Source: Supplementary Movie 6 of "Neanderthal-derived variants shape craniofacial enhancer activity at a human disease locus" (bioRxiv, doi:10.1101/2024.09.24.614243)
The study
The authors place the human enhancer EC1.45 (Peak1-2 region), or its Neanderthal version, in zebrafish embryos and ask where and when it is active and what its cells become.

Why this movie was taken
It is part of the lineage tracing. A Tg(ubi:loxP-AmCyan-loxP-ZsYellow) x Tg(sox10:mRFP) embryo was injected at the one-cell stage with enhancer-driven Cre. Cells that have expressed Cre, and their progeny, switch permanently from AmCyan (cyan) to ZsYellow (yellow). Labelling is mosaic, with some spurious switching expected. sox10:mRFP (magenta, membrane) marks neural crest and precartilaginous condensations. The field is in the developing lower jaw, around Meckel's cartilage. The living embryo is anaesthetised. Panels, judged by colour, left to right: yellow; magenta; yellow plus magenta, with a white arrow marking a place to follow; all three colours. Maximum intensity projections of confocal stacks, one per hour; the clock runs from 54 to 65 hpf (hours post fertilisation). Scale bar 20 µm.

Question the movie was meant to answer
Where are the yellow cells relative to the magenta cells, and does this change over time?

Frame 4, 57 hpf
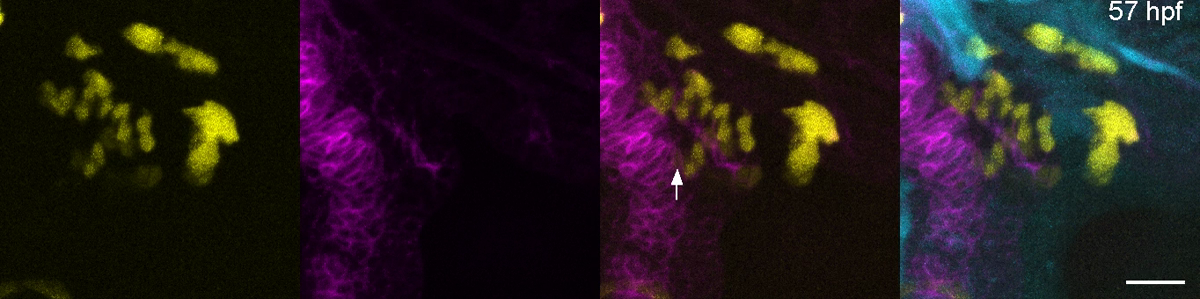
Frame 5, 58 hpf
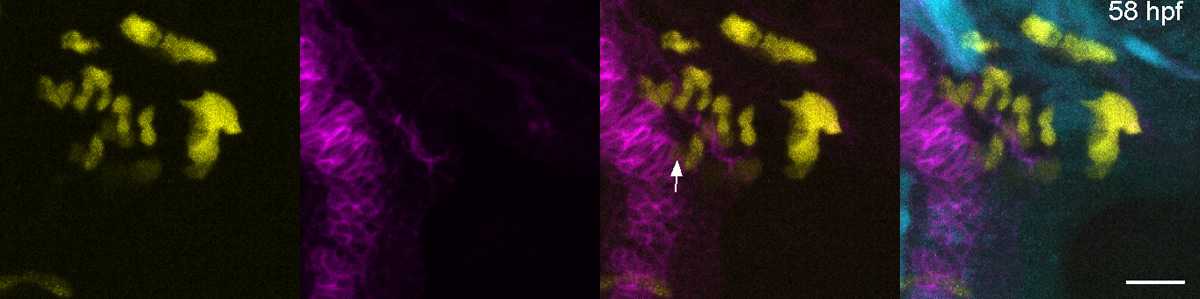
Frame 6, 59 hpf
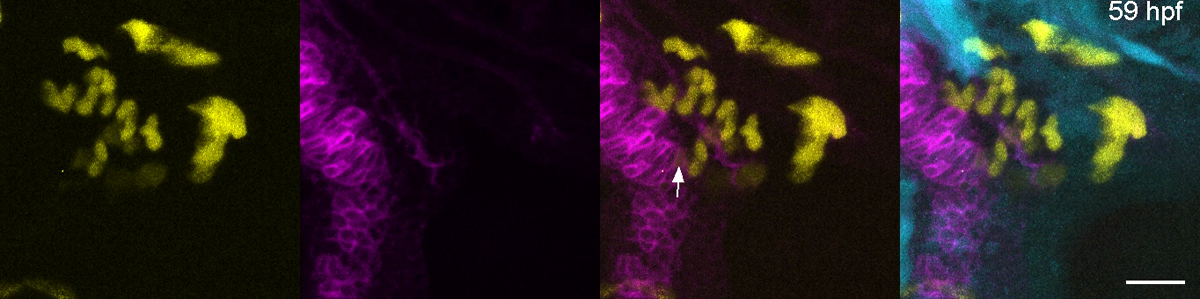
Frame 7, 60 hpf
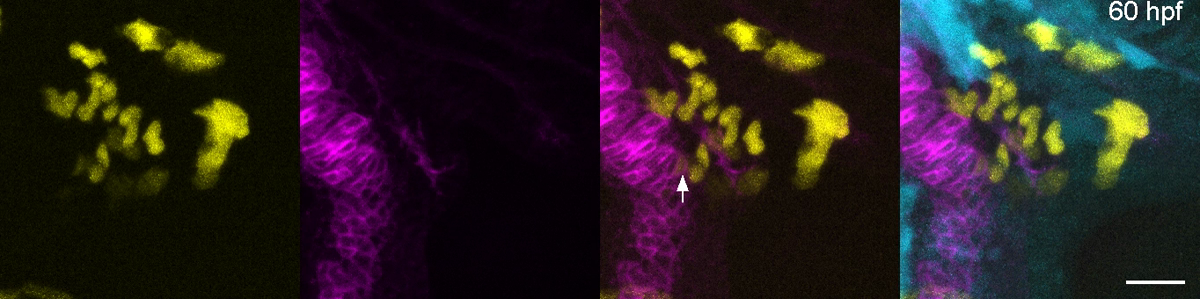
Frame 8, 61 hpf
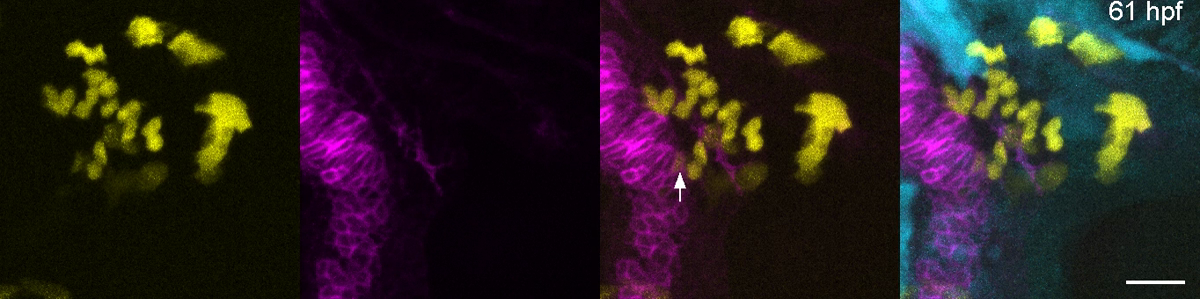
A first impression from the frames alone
One ZsYellow cell becomes visible in place inside the condensation edge and is gradually ringed by mRFP membrane. Frames: a faint ZsYellow lobe separates from its bright neighbour at 57 hpf, brightens to a maximum near 63 hpf while surrounding mRFP is level or falling, and is outlined by mRFP at 64-65 hpf. No string cell is seen to move there. Inference: a cell with enhancer history sits in, or is being incorporated into, the cartilage condensation. The cell gains reporter late, or gains mRFP and a condensation position late. The second option would mean peri-condensation mesenchyme adding chondrocytes to the flank after stacking has begun. Changing depth is the main rival explanation.

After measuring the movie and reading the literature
Marked cell brightens in place at cartilage edge
In one embryo, one cell marked by past use of a SOX9 enhancer lies at the edge of the forming jaw cartilage almost from the start of the film and lights up there without visibly moving in, an event the authors already report as the "emergence" of such a cell.

Two tests that the biological claim needs could not be run: optical sections showing yellow cytoplasm inside the magenta outline, and depth-corrected brightness. A third came out against it: the magenta rise is not special to this cell. Everything below concerns one cell in one embryo.

The zebrafish lower jaw forms from a condensation of neural crest cells marked by sox10:mRFP. The authors asked whether cells that once used the SOX9 enhancer EC1.45 end up in it. The first reader picked a dim yellow cell at the arrow tip that seemed to appear at 57 hpf and to be gradually ringed by membrane.

The cell is real but does not begin at 57 hpf. It reads 10 counts at 54 hpf, where glare from its neighbour at equal distance gives 0.4, and is a separate blob by 55-56 hpf. It reaches 52 at 63 hpf and drops to 29 at 65 hpf. Relative to the condensation, the yellow shoulder sits at the same place in 11 of 12 frames, without setting the lobe position by hand. In projection, then, it is already at the flank and does not walk in.

Its rise (x5.1 from 54 to 63 hpf) exceeds all 17 other tracked peaks (median x1.8). Against a purely private change, 14 of 17 others also rise and 16 of 17 peak at 60-64 hpf. From 57 hpf one dim cell exceeds it, on an uncertain track.

The outer magenta wall goes from 0.21 to about 0.55 of the condensation by 59 hpf, then stays flat. Five of nine other heights along the flank show a similar rise, including one 30 px away. Condensation mRFP was rising, not level, until 60 hpf. The clear ring at 64-65 hpf comes from a darkening centre while the wall itself dims.

What is seen is a stationary cell brightening. The cause is untested. Changing depth or optics (about 0.45) and true reporter gain (about 0.4) are nearly even; overlap of two cells is about 0.15. Spurious recombination remains possible.

The source paper reports this event in its text, movie legend and Supplementary Fig. 4Bi; its published version, PMC12669974, repeats it. What is left is a measurement: early faint signal, no visible entry, and brightening partly shared with the field. Mouse tracing already shows that cells around condensations can become chondrocytes (PMC10267520). No other opened movie carries the Cre label, so repetition is untestable. Interest is low.

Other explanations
1. Depth, focus or field-wide optical change (about 0.45). For: 14 of 17 other yellow peaks rise and 16 of 17 peak at 60-64 hpf; wall mRFP also rises at dy +30 px; frames 11-12 dim abruptly. Against: lobe fold exceeds all 17 from 54 hpf; flank heights -24, -18, +18, +24 px do not rise alike. Untested: needs the stacks.
2. Yellow cell above or below an unlabelled mRFP cell (about 0.15). For: projections only. Against: they keep the same place together over the film. Untested: needs optical sections.
3. Entry from the yellow string. In-plane entry is unlikely (about 0.1-0.15): unchanged position. Hourly frames and projections leave entry along z, or before 54 hpf, open. I did not track every string cell, so I do not claim that none left.
4. Neighbour's glare: rejected, halo 0.4-6.6 against 10-52.
5. mRFP bleed-through: rejected, brighter mRFP region reads about 0 yellow.
6. Spurious F0 recombination: authors note it; not excludable with 1 cell and no Cre-negative movie.
7. Late ring as mRFP gain: not supported; wall ratio flat from 59 hpf while the centre darkens.

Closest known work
Nearest: PMC12669974 (opened), the published version of the source, with the same cell and the same claim. What is left as new is only a measurement: faint signal by 54-55 hpf, no in-plane movement, and shared brightening.
PMC10267520 (opened, abstract and introduction): mouse Hes1-creER; cells around the condensation give chondrocytes and perichondrium. Same general idea; differs in species, limb setting and fixed-tissue tracing.
PMC4207671 (opened passages): zebrafish sox10:lyn-tdTomato movie of Meckel's, rearrangement 48-56 hpf, sox10:eGFP in Meckel's by 54 hpf, arrangement stable by 66 hpf. Same cartilage; no enhancer lineage.
PMC5417851 (opened passages): mouse clones integrate transversely, including in Meckel's; perichondrial source offered as a possibility. Not live.
PMC7655526 (opened passages): EC1.45 is decommissioned in chondrocytes.

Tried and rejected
Rejected: neighbour glare, bleed-through, duplicated frames and saturation, visible in-plane entry, late mRFP gain as the source of the ring.
Withdrawn after checking: that the outer-wall mRFP rise is specific to this cell. Two flat flank patches suggested it; ten heights along the flank did not (5 of 9 other heights rise x1.43-1.60). Also withdrawn: that no string cell goes missing, which was never tracked.
Weak measures: window-maximum tracker is contaminated by large cells and gives the lobe only x2.5; the x6.2 it gave the dim cell at (123,188) became x1.84 from 54 hpf and x3.41 from 57 hpf with another tracker, whose track jumps. Sector contrast was inconclusive. AmCyan in panel 4 could not be separated from mRFP. Movies 1, 4 and 5 lack the Cre label.

